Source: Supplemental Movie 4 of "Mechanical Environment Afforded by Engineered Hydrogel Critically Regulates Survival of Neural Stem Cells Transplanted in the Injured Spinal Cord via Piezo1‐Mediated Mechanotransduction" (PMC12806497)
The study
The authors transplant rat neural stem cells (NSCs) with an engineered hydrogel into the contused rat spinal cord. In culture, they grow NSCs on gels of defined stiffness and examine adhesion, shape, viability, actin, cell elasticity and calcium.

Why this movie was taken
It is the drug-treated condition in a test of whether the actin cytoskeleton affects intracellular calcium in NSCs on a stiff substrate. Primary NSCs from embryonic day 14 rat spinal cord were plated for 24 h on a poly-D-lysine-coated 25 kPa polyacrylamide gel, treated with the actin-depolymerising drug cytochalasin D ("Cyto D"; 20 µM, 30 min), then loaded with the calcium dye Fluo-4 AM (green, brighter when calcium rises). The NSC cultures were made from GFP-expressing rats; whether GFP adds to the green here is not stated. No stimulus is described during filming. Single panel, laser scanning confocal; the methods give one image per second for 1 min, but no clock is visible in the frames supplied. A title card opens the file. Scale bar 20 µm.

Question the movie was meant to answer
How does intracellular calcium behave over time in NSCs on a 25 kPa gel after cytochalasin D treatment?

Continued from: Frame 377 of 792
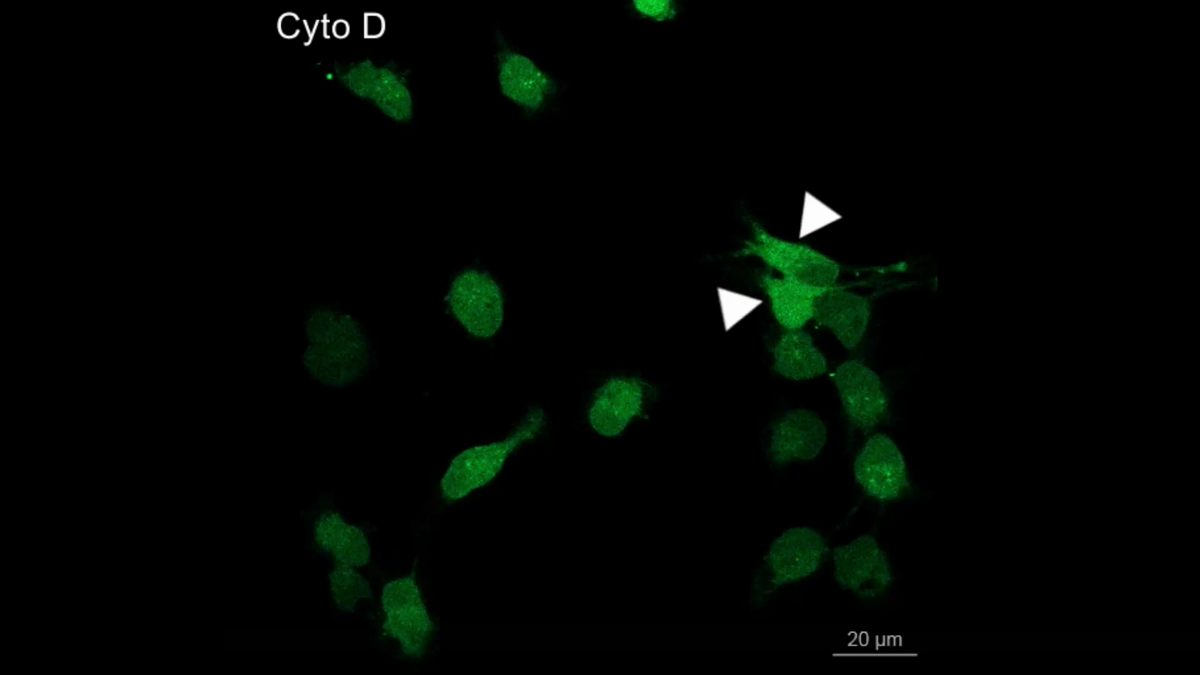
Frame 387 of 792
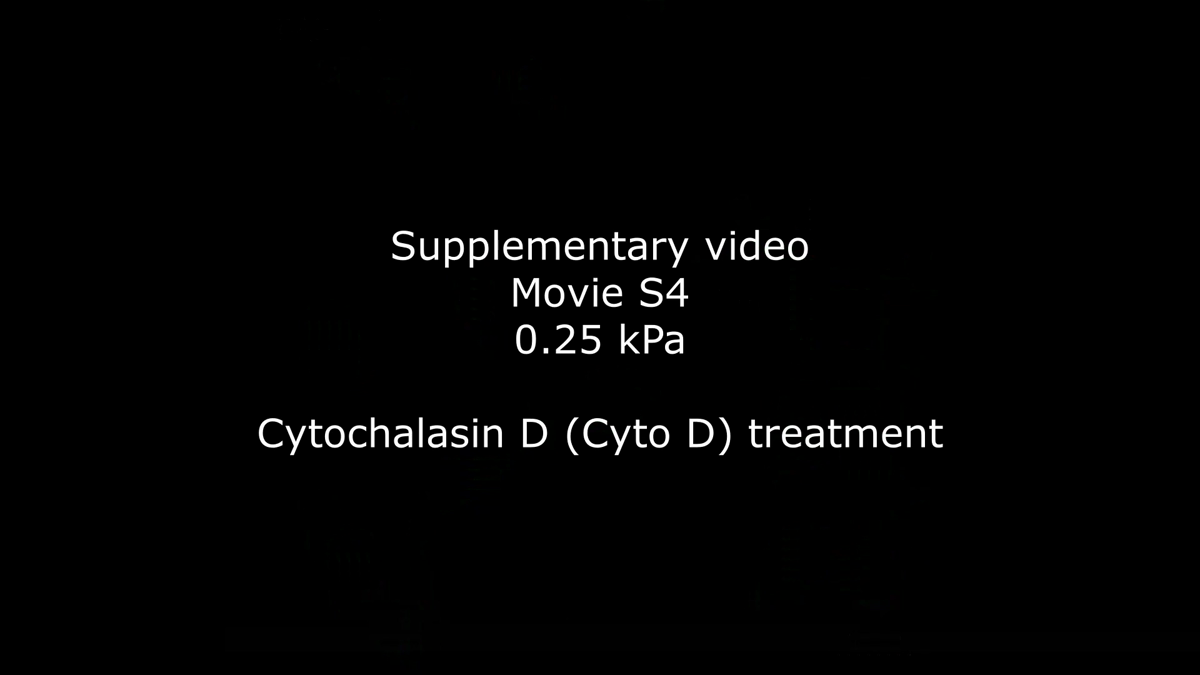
The second arrowed stem cell carries its rise to a peak under cytochalasin D: its climb gives way to a sudden surge, and Fluo-4 saturates throughout the soma and brightens its extensions, including the one leading to the process that lit first. The signal from the process was therefore followed by an abrupt upstroke, as expected if calcium crosses a threshold and triggers further store release through IP3 or ryanodine receptors, although rapid channel entry could do the same. The touching cells do not brighten with it, again favouring independent firing. The clip ends before recovery is seen.

Three of roughly twenty treated cells fired strongly and one weakly, against six of about sixteen in the control field. This fits reduced activity, but the difference is modest and rests on only one field each.

The new title card announces 0.25 kPa, a much softer gel. If substrate-resisted tension drives these transients, cells there should fire less even with intact actin, and cytochalasin D should add little. No cells are visible yet.

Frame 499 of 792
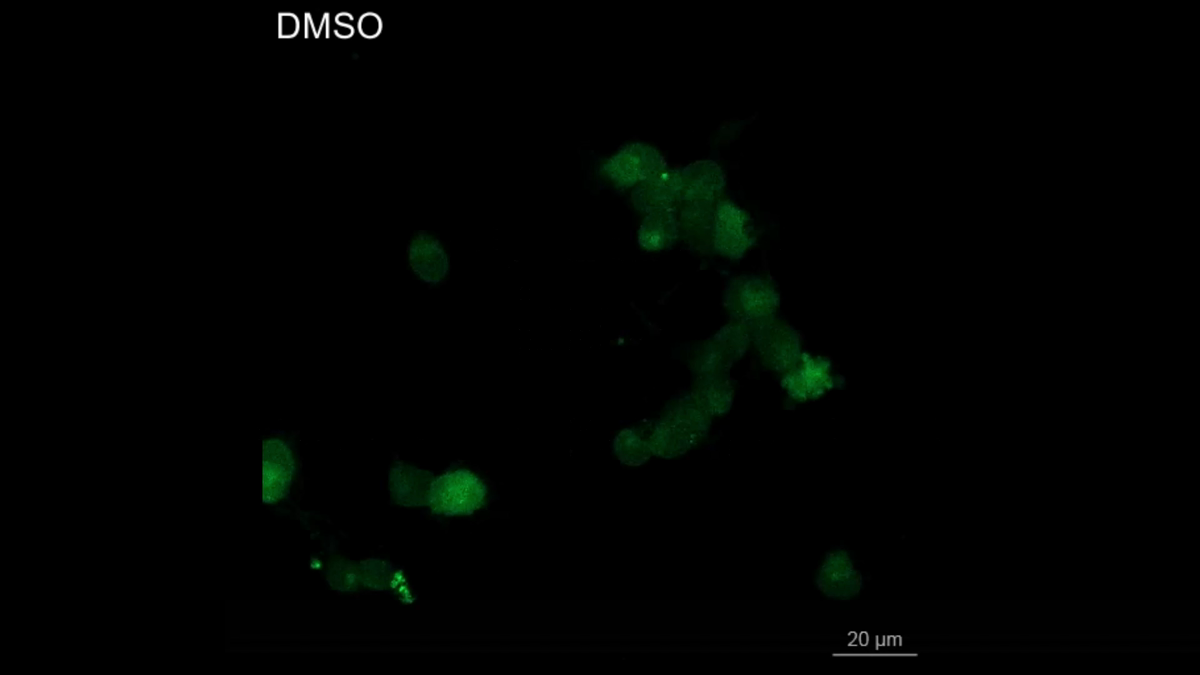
On the soft 0.25 kPa gel, vehicle-treated stem cells stay compact and hold on to one another, although no drug has been given to disrupt their actin. Most are round or oval, joined in a clump and branching chain, with only a few faint processes, unlike the extended control cells on 25 kPa. A gel this soft yields when cells pull, so contacts probably mature poorly and cell–cell adhesion wins over spreading; differences in density or attachment could contribute. Roundness in the earlier drug-treated field is therefore weaker evidence of lost actin than I suggested, since a compact shape also occurs here without cytochalasin D.

The cell at the chain's right-hand end has a knobbly, blebbed surface, which could reflect cortical contractility or early death. The bright granules beside the lower-left pair may be cell fragments or trapped dye.

Fluo-4 is uneven between cells, even within a touching pair, but this first view cannot separate calcium from loading or GFP.

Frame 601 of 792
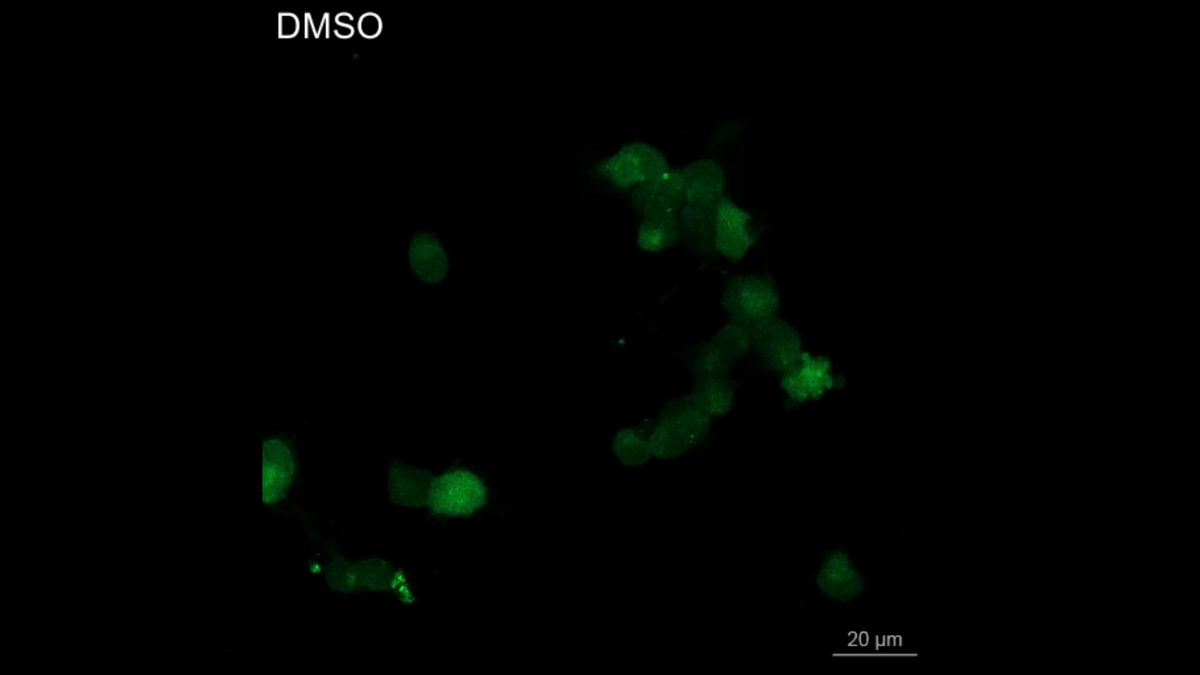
The stem cells on the soft gel keep their calcium steady: Fluo-4 hardly changes in any soma, and no cell shows the flare and decline seen in several vehicle controls on 25 kPa over a similar stretch. This fits the idea that a yielding gel lets little tension build, so mechanosensitive channels rarely open and stores are seldom triggered. Still, this is one field, very brief spikes could be missed, and weak attachment, cell health or clumping could also quiet the cells.

Because the brighter cell of the left-hand pair stays equally bright, uneven dye loading or GFP probably explains the difference, though sustained high calcium is possible. The blebbed cell keeps nearly the same knobs. Contractile blebs in other cells usually swell and retract within a minute or two, so this now looks more like a stressed or dying cell.

With so little baseline activity, cytochalasin D would have few transients to suppress here.

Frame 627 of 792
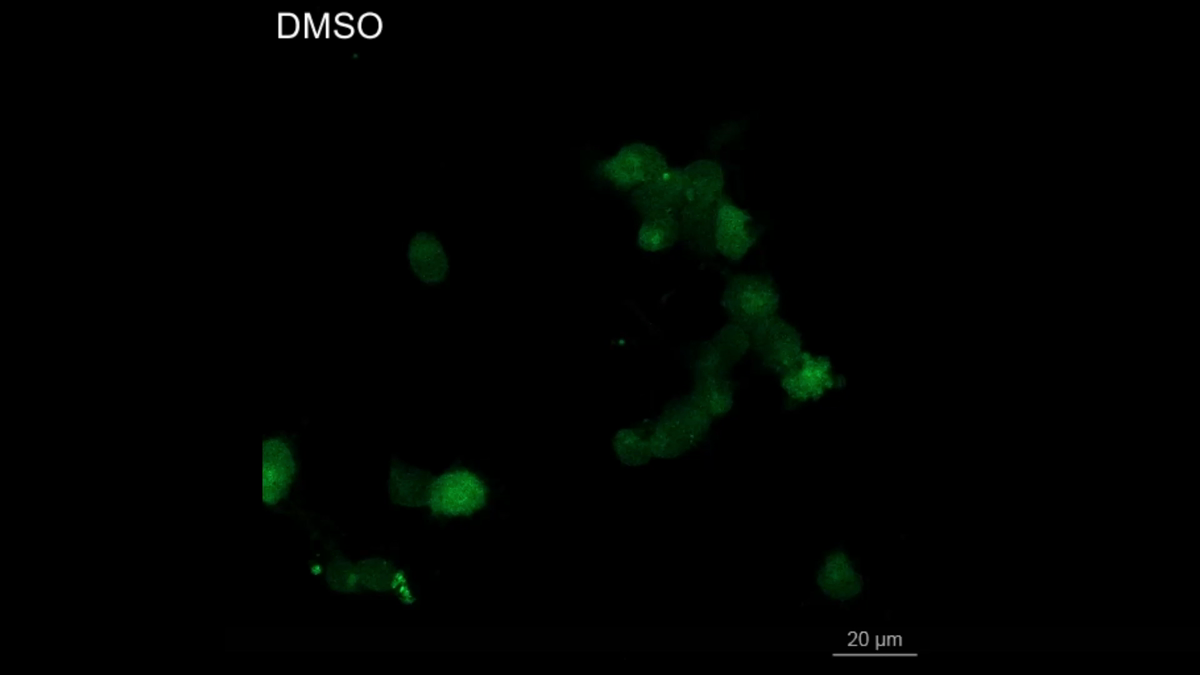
The stem cells on the soft gel stay at rest: Fluo-4 holds level in every soma, including the clumped and chained cells, with nothing beyond flicker from image to image. A steady cytosolic level is an active balance, in which pumps remove calcium as fast as it leaks in from outside and from the endoplasmic reticulum. Here that balance is apparently never tipped far enough to set off a large release.

This stretch is short, and the stiff-gel controls also paused between transients. Together with the earlier part of this clip, however, the quiet now lasts about as long as the whole stiff-gel control clip, in which six cells fired, so the contrast is firmer, though still one field each. Because no cell here has responded, the movie cannot show that these cells could fire if stimulated. Empty stores, poor health or a strong GFP background hiding small rises remain alternatives to low tension.

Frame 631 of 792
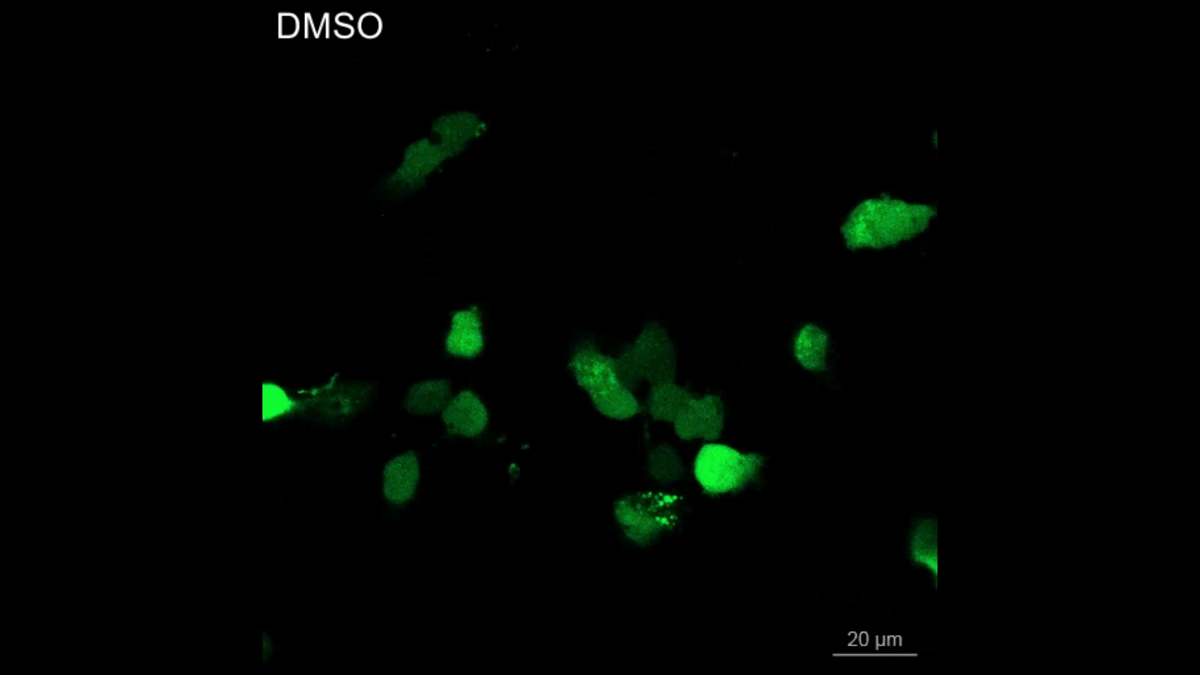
These are different stem cells on the soft gel: the movie cuts to a new field, so no cell brightened or moved between these frames. The DMSO label also outlasted the cut in the stiff-gel section, so these are probably the cytochalasin D cells, pending a new label.

Most cells are again round or oval, singly or in small groups, much like the vehicle cells on this gel. If the drug is present, that fits cells with little spreading left to lose; its effect on actin cannot be read from shape here. A beaded thread beside the very bright cell at the left edge could be a retracted process, and the bright granules in one lower cell are probably dye trapped in vesicles or early damage.

Fluo-4 is saturated in that edge cell and nearly so in the round cell below the cluster, while touching cells are dim. Either could be at high calcium or heavily loaded with dye or GFP; dimming over the next seconds would favour a transient.

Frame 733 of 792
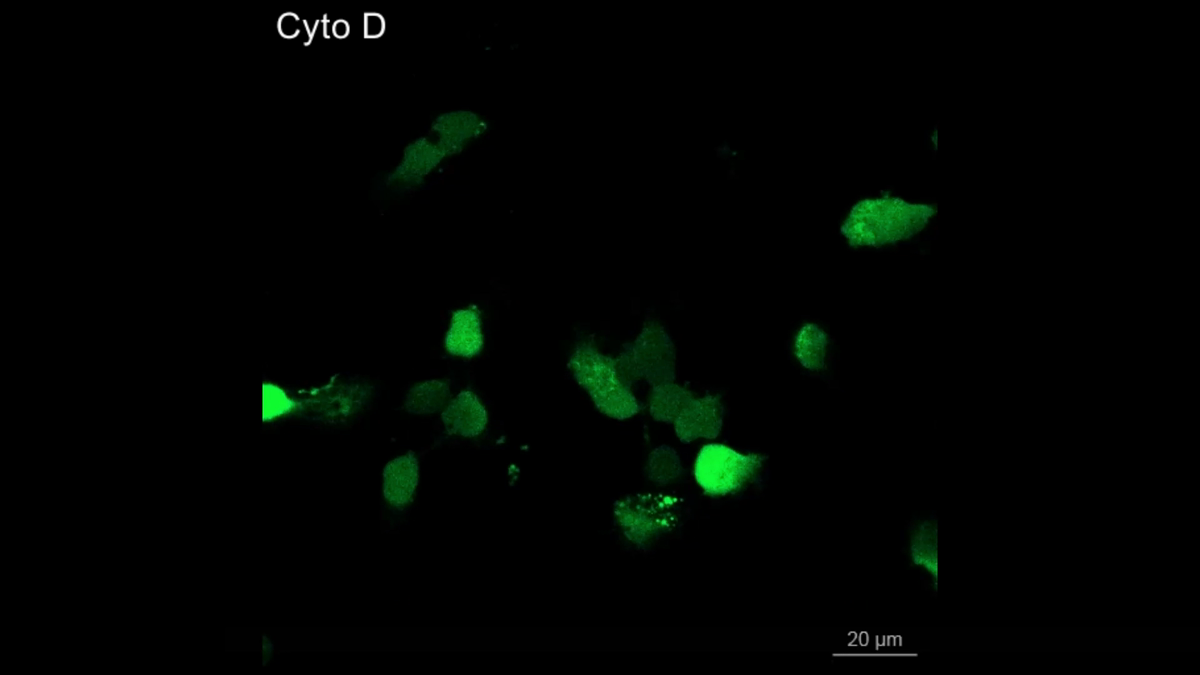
The stem cells on the soft gel stay at calcium rest with cytochalasin D present: the label has changed to Cyto D, confirming the drug condition, and no soma flares or recovers. The edge cell and the round cell below the cluster stay bright, so heavy dye loading or GFP is likelier than a transient. Sustained high calcium remains possible, and saturation could hide changes within them. Several other cells dim gradually by about a tenth to a third, while the process-bearing cell beside the edge cell brightens by about a quarter on the same schedule. Opposite slow shifts in step point to a small change of focus, with some bleaching, more than to calcium.

The drug has little to suppress here, since vehicle cells on this gel were already silent. This fits calcium activity needing tension that a soft gel cannot support, but silence in both conditions cannot itself show that actin is involved. The quiet does suggest that cytochalasin D does not generally trigger calcium release through stress, so the treated cells that fired on 25 kPa more probably kept some spontaneous activity. Cell shapes hold too, with no visible blebbing or collapse during this stretch.

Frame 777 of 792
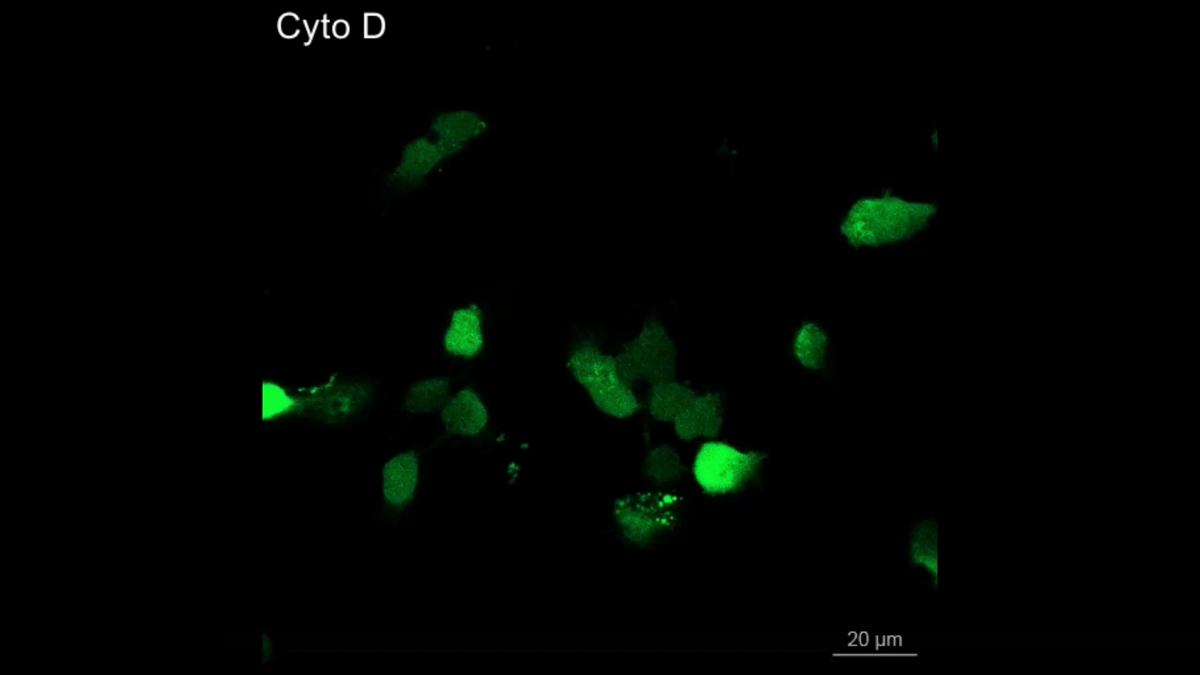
The treated stem cells on the soft gel remain at calcium rest to nearly the end of the clip: no soma flares, and the dim cells touching brighter ones stay dim. The round cell below the cluster and the edge cell have now stayed bright throughout, far longer than the first treated cell's transient on 25 kPa seemed to last, which strengthens heavy dye loading or GFP as the explanation, although a sustained calcium rise hidden by saturation is still possible. The granules in the lower cell also keep their brightness and rough arrangement, as expected for dye trapped in vesicles rather than brief calcium release.

Across the four fields, transients appeared only on the stiff gel, in more control than treated cells. That fits stiffness and actin jointly supporting calcium activity, probably through tension. However, with one field per condition and no stimulus to show that the silent cells could respond, the movie cannot establish that mechanism.

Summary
Neural stem cells keep cytosolic calcium low with pumps; entry through membrane channels, probably amplified by store release, produces transients. Known work links traction by the actin–myosin network to local Piezo1 calcium flickers in neural stem cells (PMC6685976), which cytochalasin D should weaken. No clock is shown, so times are movie frames; each image is held for about six frames.

On 25 kPa, vehicle (DMSO) cells were spread and branched, and six of about sixteen fired separate Fluo-4 transients (frames 115–237), while a thin process brightened repeatedly on its own. After a cut at 243, a treated field showed mostly compact cells. Its process-bearing cell flared by 249 and largely recovered by 351; a compact cell at the top edge doubled its signal by about 270 and recovered slowly, and another rose weakly near 317. A process then lit at 353–365, and the soma it probably belongs to climbed from 371 and surged just before the clip ended at 387. The remaining treated cells stayed steady.

On 0.25 kPa, vehicle cells were already compact and clumped, and none flared (499–627). Treated cells on this gel were similarly round and quiet (631–777), with a few constantly bright cells probably reflecting loading or GFP. Transients therefore appeared only on the stiff gel.

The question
After cytochalasin D on 25 kPa, calcium stays steady in most stem cells, but large transients persist in a few. Three of roughly twenty cells fired strongly (249–351, 261–377 and 353–387) and one weakly (about 291–345). The vehicle field had six responders of about sixteen (115–237), so the drug may reduce activity but does not abolish it.

The movie answers the descriptive question clearly for this field, but only partly tests actin's role: there is one field per condition, the actin is not imaged, and different cells are compared. Quiet soft-gel cells (499–777) fit a tension mechanism but do not establish it. The study's other movies support the stiffness contrast: untreated cells fire widely on 25 kPa and hardly at all on 0.25 kPa, and several cells on a 0.2 kPa gel brighten after the Piezo1 agonist Yoda1, so softness does not by itself disable calcium responses.

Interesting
The second treated cell's rise seems to begin in a thin process and reach the soma one or two images later, ending in an abrupt surge (353–387). This could be local entry in a protrusion setting off store release despite actin disruption; the order is clear, the ownership of the process and the cause less so, with one cell. Faster imaging, removing external calcium, blocking IP3 receptors or emptying stores with thapsigargin would separate sources, while phalloidin staining of the same cell would show how much actin remained. Cytochalasin D can itself raise channel activity, as with TRPC6 in kidney podocytes (PMC8122765), so a drug-evoked rise is another possibility.

Touching stem cells rarely fire together on the stiff gel (249, 387), yet two pairs of neighbours in the control field fired in succession (125–155). I am moderately confident that most triggers are private to each cell, but a short-range relay is open. Dye transfer, gap-junction blockers and ATP-receptor antagonists would test coupling and relay.

One vehicle cell stayed high after flaring while its neighbour recovered (219–237), hinting at different entry or clearance, or injury. The plateau is fairly clear, its cause uncertain. Longer ratiometric recording, channel blockers, a viability dye and staining for Nestin and early neuronal markers could distinguish damage from differentiation state.

